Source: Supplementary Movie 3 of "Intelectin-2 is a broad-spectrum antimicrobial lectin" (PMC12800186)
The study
The authors make recombinant mouse and human intelectin-2, secreted carbohydrate-binding proteins (lectins) of mucosal surfaces, and test which sugars, mucins and microbes they interact with and what follows.

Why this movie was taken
It is part of the tests of what mouse intelectin-2 (mItln2) does to bacteria. Live Limosilactobacillus reuteri (strain DSM 20016 according to the methods), a gram-positive bacterium, are in a lysine-coated well in calcium-containing buffer with 5 µM StrepII-tagged mItln2. Green is SYTO BC, a nucleic acid stain marking the bacteria; red is a fluorescent antibody (StrepMAB Classic-649) against the tag on mItln2. The legend also mentions brightfield, but the frames seen show only green and red on black. Single panel, lectin-treated only; an untreated sample is in a separate movie. The legend says one image every 10 min over 6 h, but the file has about 24 frames and no printed clock, so exact times are unsure. Scale bar 50 µm.

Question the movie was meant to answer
Do the SYTO BC and lectin signals of the bacteria change over time with mItln2, and if so, how?

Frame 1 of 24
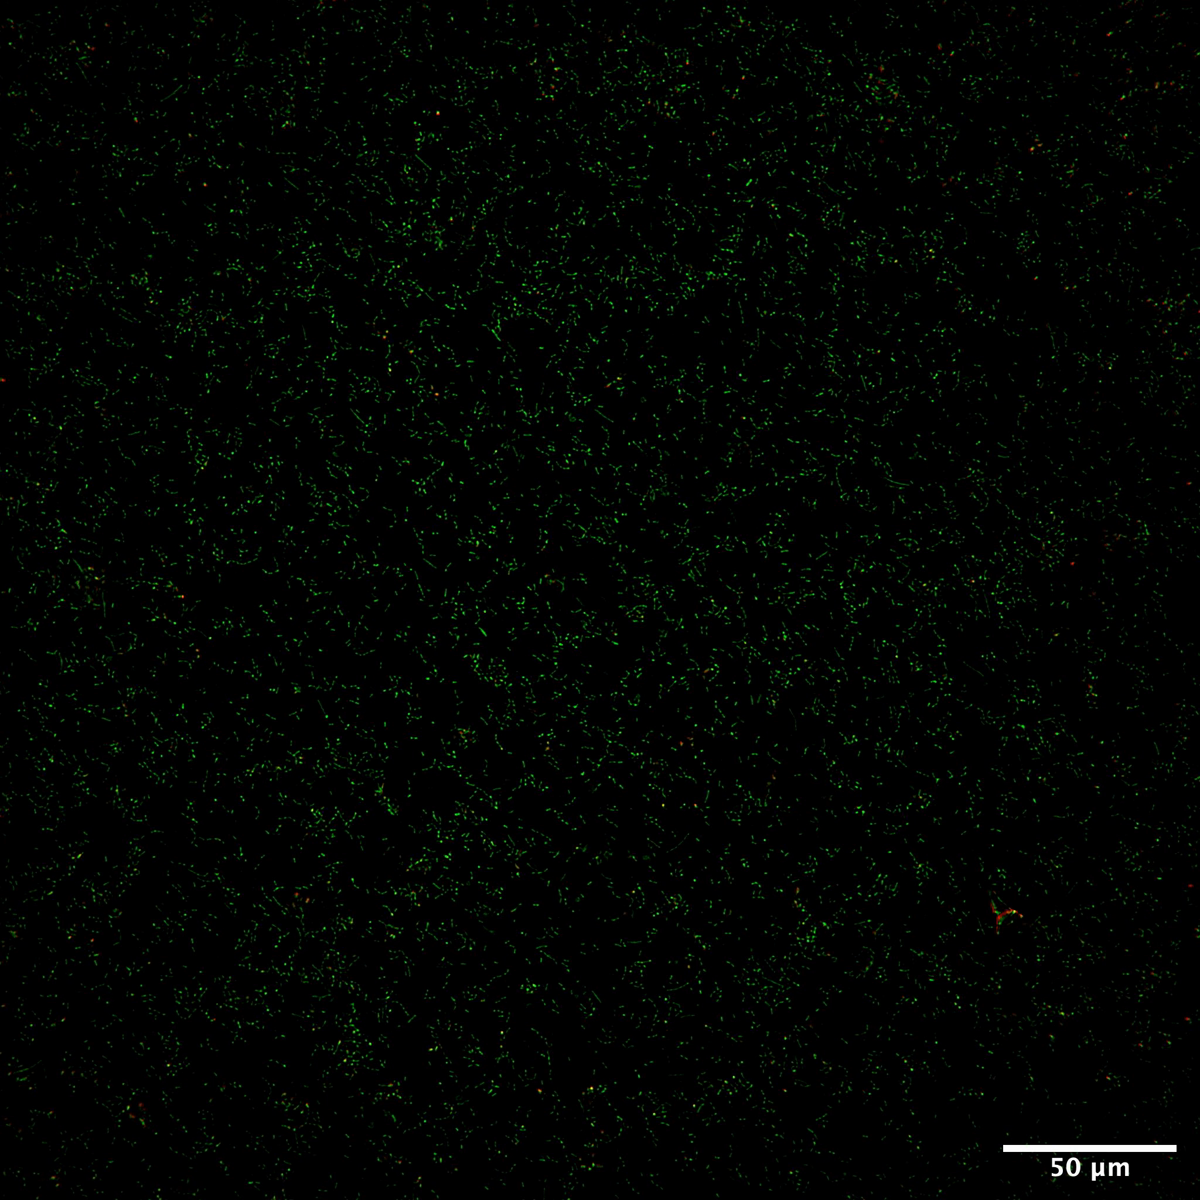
Limosilactobacillus reuteri is a gut-dwelling gram-positive bacterium whose thick peptidoglycan wall, with its attached glycopolymers, contains the cell's turgor and is exposed to host lectins. Intelectins are secreted at mucosal surfaces as multivalent proteins. From other work, each carbohydrate site uses bound calcium to grip sugars through neighbouring hydroxyls, so one molecule can attach to many surface glycans and may bridge cells. Here mItln2 and calcium are both supplied, and the lysine coat probably holds the negatively charged bacteria in place. The experiment asks whether the lectin accumulates on these cells and whether they keep their nucleic acid. SYTO BC enters intact cells too, so its presence does not prove viability, while its later loss could mean leakage or lysis, but also detachment, bleaching or focus drift.

At the start, most bacteria retain nucleic acid and carry little detectable lectin: SYTO BC fills thousands of short rods, some in pairs or short files, spread as a sparse layer without large aggregates. Tag antibody marks only scattered cells and one branched, lectin-rich clump, perhaps pre-aggregated protein or bacteria. Binding is therefore either just beginning, limited to a susceptible minority, or still below detection.

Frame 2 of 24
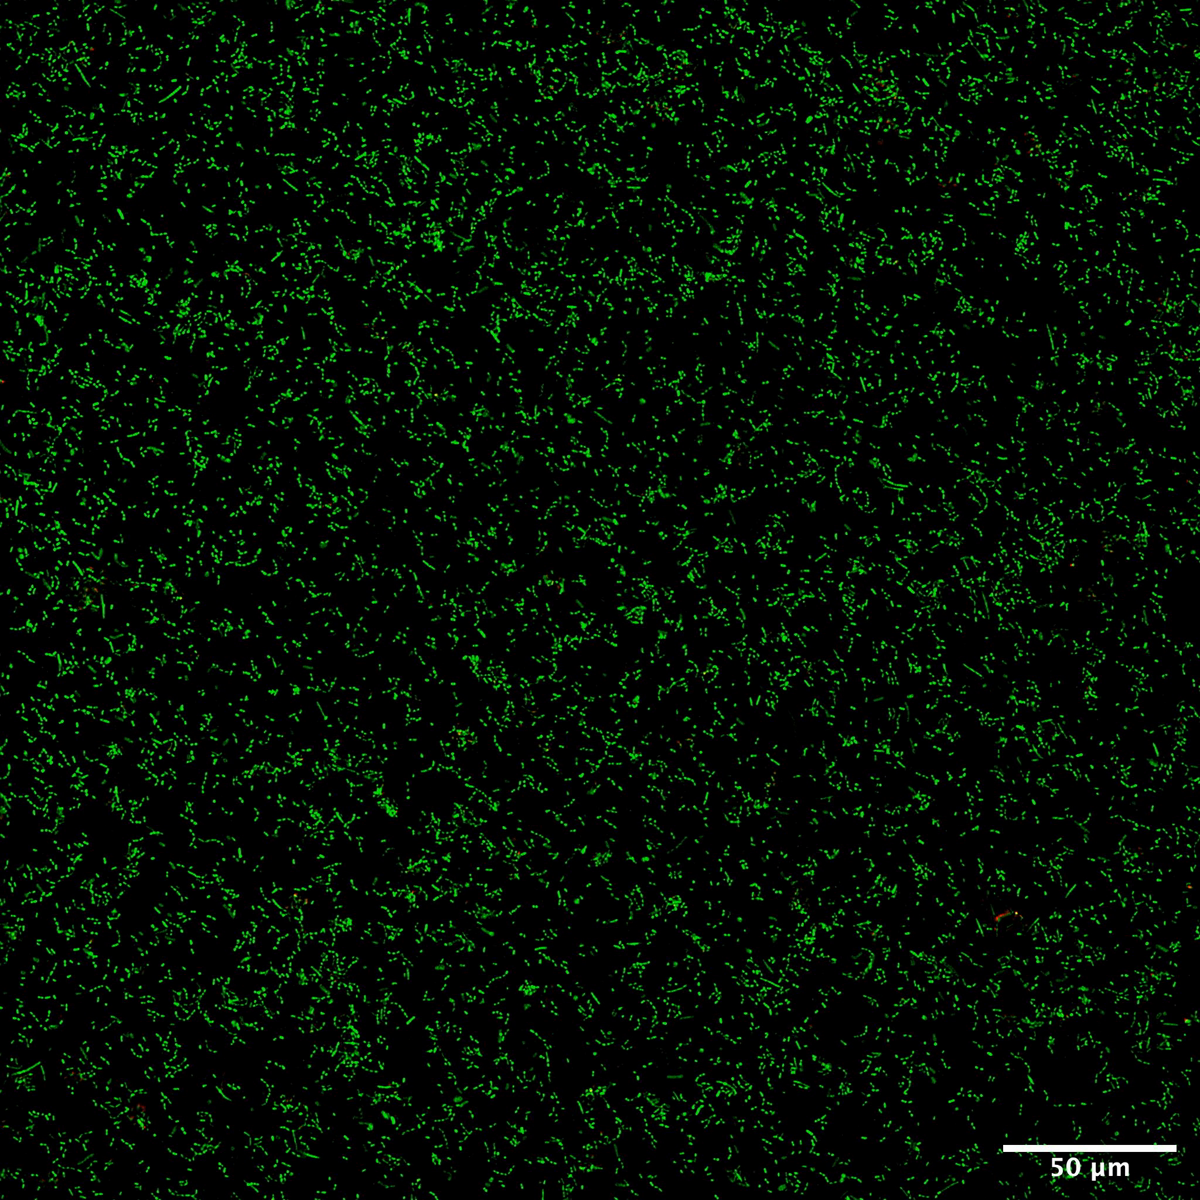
The bacteria still hold their nucleic acid, with no sign of lectin-driven loss. SYTO BC is roughly three times stronger in nearly every rod, and the rods look thicker and start to merge with their neighbours, yet almost all were already visible in frame 1, so the rise is not a new set of cells. Growth is too slow to explain it within one interval. Dye still crossing the envelopes and fluorescing once bound to DNA and RNA could brighten every cell, but a shift of focus fits better: in brightfield of part of this same field (Supplementary Movie 2) the rods lose their contrast in this frame. The brighter stain therefore need not mean more nucleic acid or more dye per cell.

Lectin has not spread across the population: the tag-antibody signal on scattered cells and on the branched clump is weaker than before, by about a third to a half. The same focus change could cause this, so it does not establish that mItln2 is unbinding. Widespread coating and new aggregation are not evident.

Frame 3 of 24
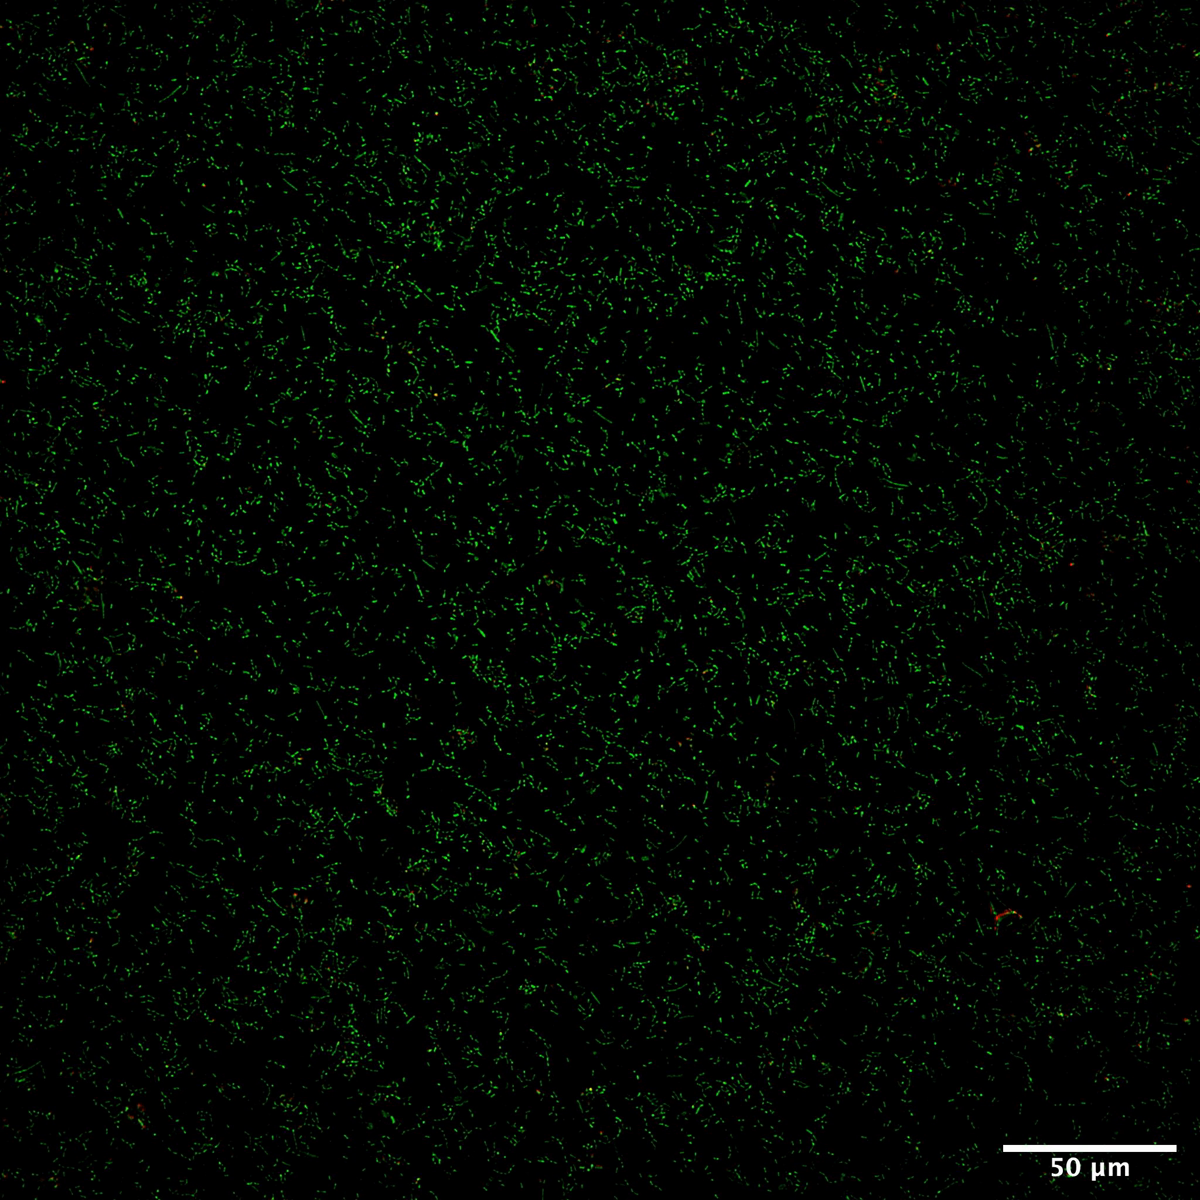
MItln2 is again detected on about as many sites as in the first frame, so this is mostly old lectin coming back into view and not clear new binding. Tag antibody strengthens on the branched clump and scattered spots, and nearly four in five of the marked sites were already marked in an earlier frame. Binding stays uneven from cell to cell, probably because a few cells expose more accessible glycans or have damaged walls, though small lectin aggregates landing on them would look similar. The great majority of rods lack detectable lectin.

SYTO BC falls by nearly half across the whole population, including lectin-negative cells, while chains and clusters keep their positions, so wholesale detachment is unlikely. Leakage caused by mItln2 would be expected first in the coated cells, yet some of those remain well stained. Brightfield of part of this field shows the rods regaining contrast at the same time, so a return of focus explains both the SYTO BC fall and the stronger lectin signal. Lysis is not shown, although lectin below detection cannot be excluded.

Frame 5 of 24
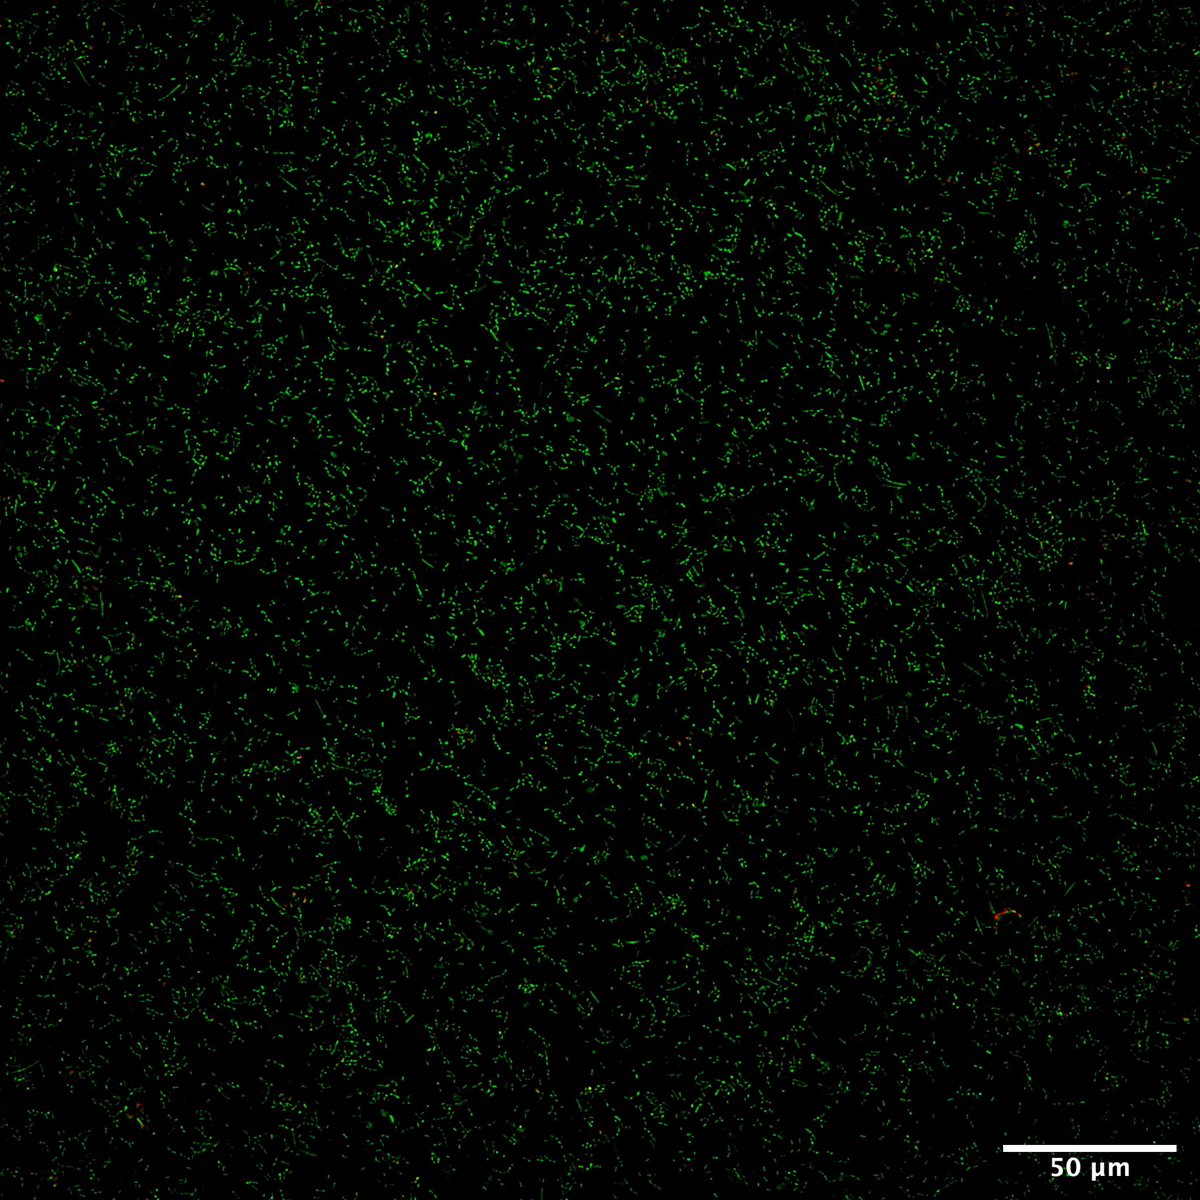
The bacteria hold their nucleic acid and their places over this interval, and mItln2 remains confined to a small minority. SYTO BC stays level in the rods for one frame step and then rises by about a tenth, in all parts of the field. The fall of the last interval has therefore not continued, as progressive leakage or bleaching should, which again favours focus as its cause.

The same scattered cells and the branched clump keep the tag-antibody signal, with only slight changes in individual spots. This persistence suggests stably held lectin, though continual exchange at the same sites would look identical. Several lectin-positive rods still contain SYTO BC, so detectable binding has not quickly emptied them. If mItln2 does harm these cells, the damage probably needs more lectin or more time to breach the wall and membrane. Chains and small groups are not drawing together, but anchored cells could not easily move to be cross-linked, so this says little about the lectin's bridging ability.

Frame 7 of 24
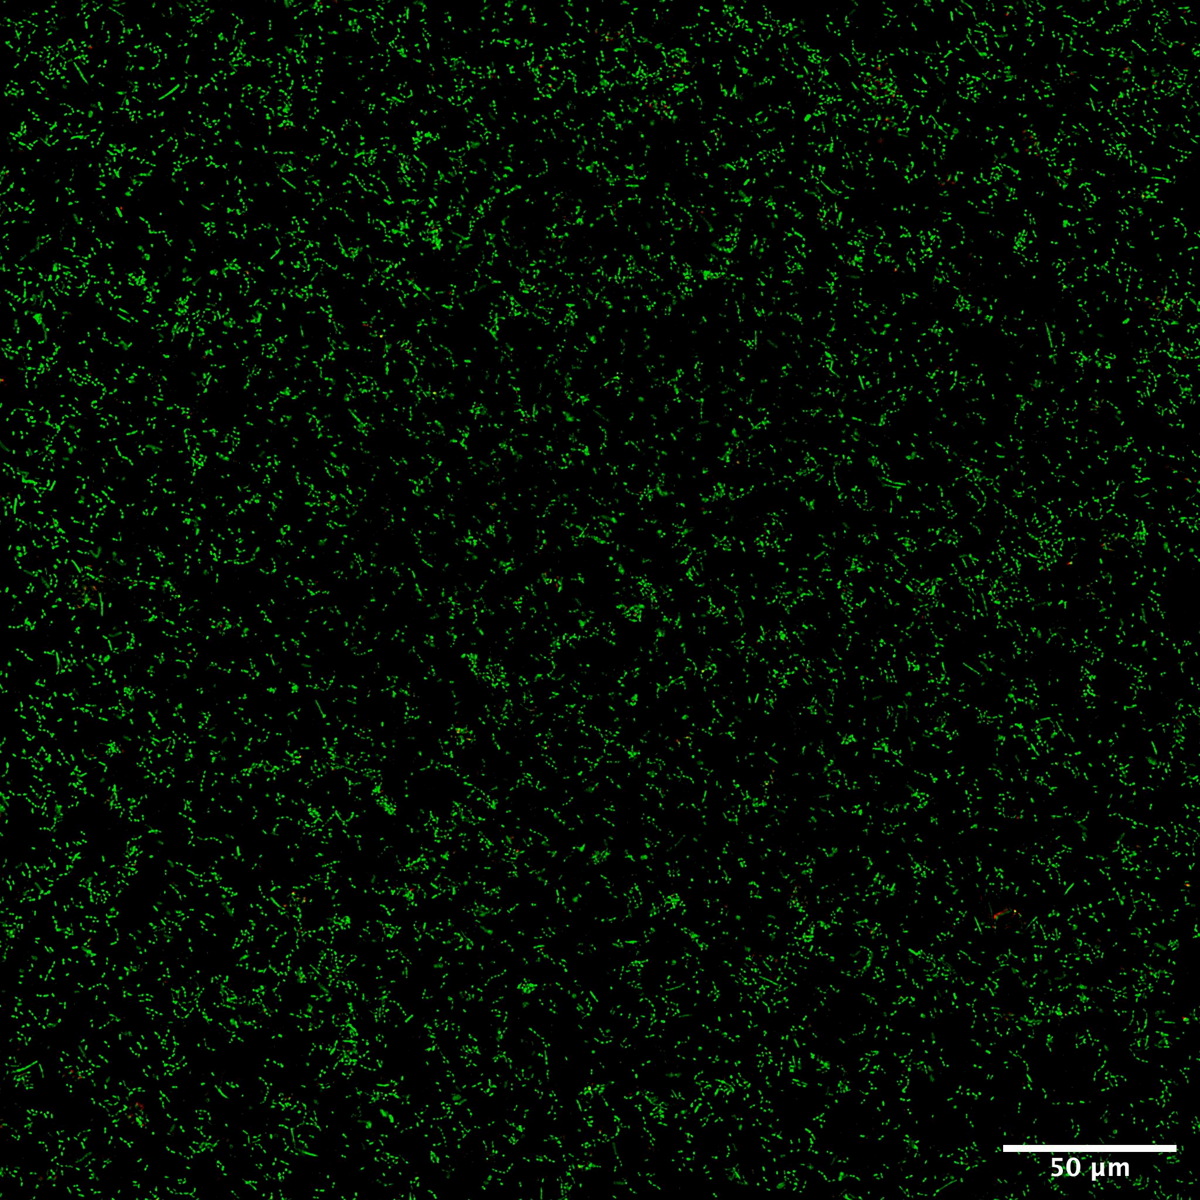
The bacteria show no progressive response to mItln2 yet: they keep their nucleic acid and their places, while SYTO BC holds steady at first and then jumps abruptly in nearly every cell. Membrane damage could let in more dye and brighten cells before any leakage, but that should appear first in lectin-bearing rods and spread cell by cell. Instead, lectin-negative chains brighten together, more toward the edges of the field than near its centre, as a shift of focus across a slightly tilted or curved well floor would produce.

Tag antibody weakens at the same time on the branched clump and on scattered cells, repeating the opposite shifts of frame 2. That pairing strengthens the focus explanation, perhaps because the lectin deposits and cell interiors lie at different heights, and argues against reading the weaker signal as mItln2 release. Widespread coating is still undetected, so any killing has either not begun or does not yet empty cells of nucleic acid.

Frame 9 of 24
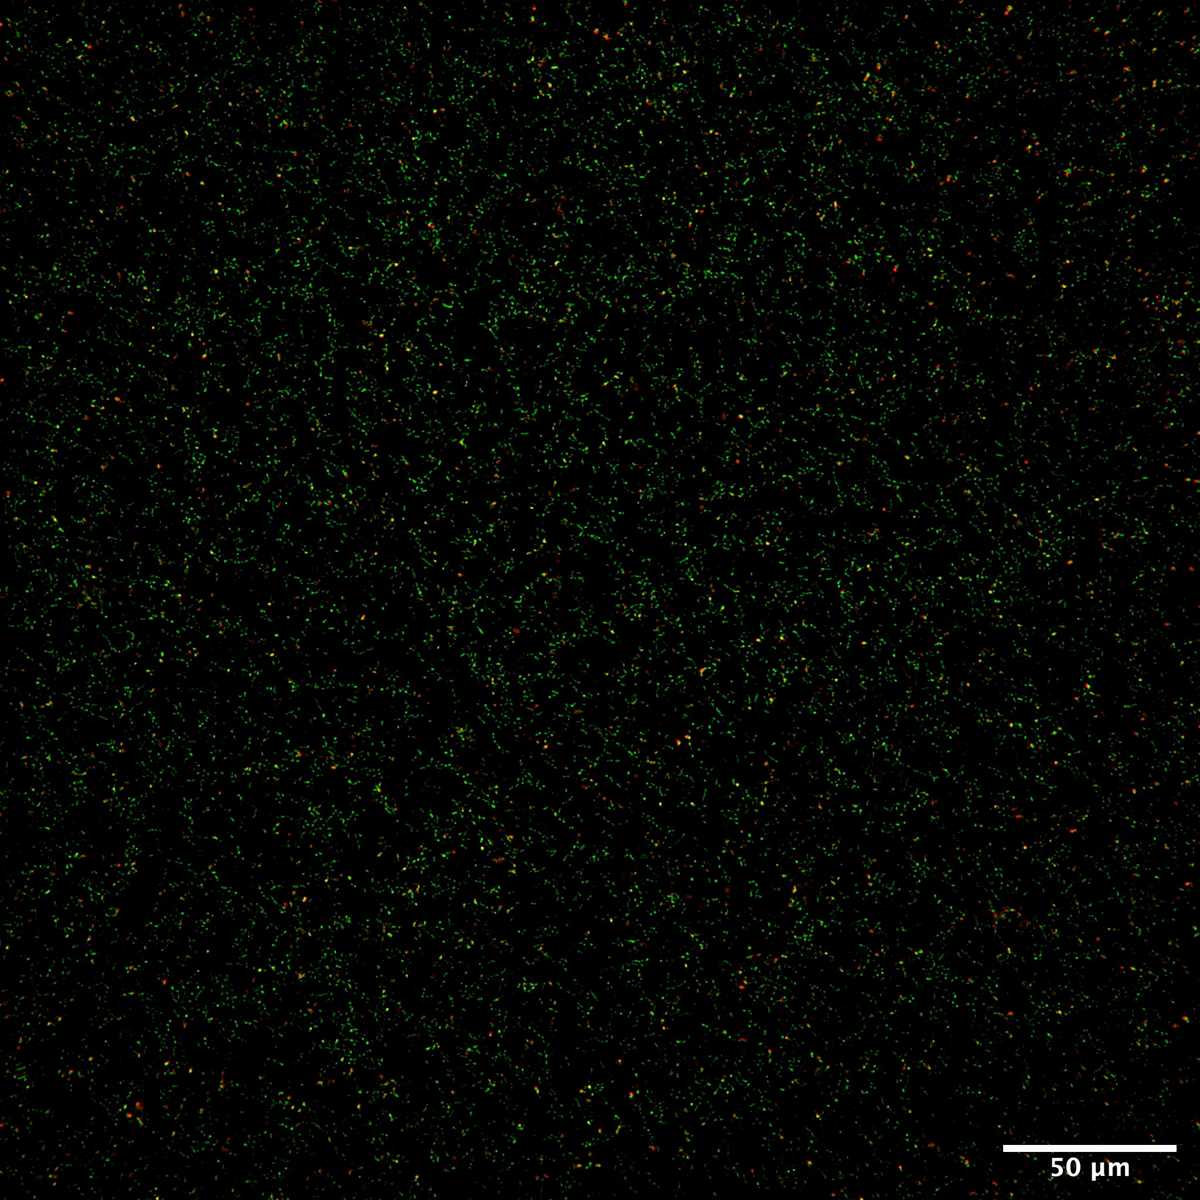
Lectin-rich bodies now appear all over the *L. reuteri* layer, while nucleic acid staining drops in most of the original rods. The bacteria change little at first, then tag-antibody spots rise from about 140 to 1,250 within a single frame step. About two thirds lie on SYTO BC-stained material seen just before, but the rest stand where no stained cell was visible, and most of these too now contain SYTO BC. That mixture suggests both lectin collecting on cells already there, probably through accessible glycans, and lectin-coated cells or aggregates settling from the fluid. Brightfield of part of this field supports arrival: refractile bodies build up over the preceding frames and become prominent now. Older lectin sites, including the branched clump, brighten as well, so a focus shift may have revealed part of the gain at once.

The SYTO BC loss is harder to assign to mItln2. Lectin-negative rods lose about half their signal, while rods that coincide with new lectin lose only about a fifth, the reverse of what simple lectin-driven leakage predicts. Brightfield contrast of the rods returns in the same step, so focus explains much of the drop. Recognisable groups keep their places, so mass detachment is unlikely. Lectin has accumulated; killing is not shown.

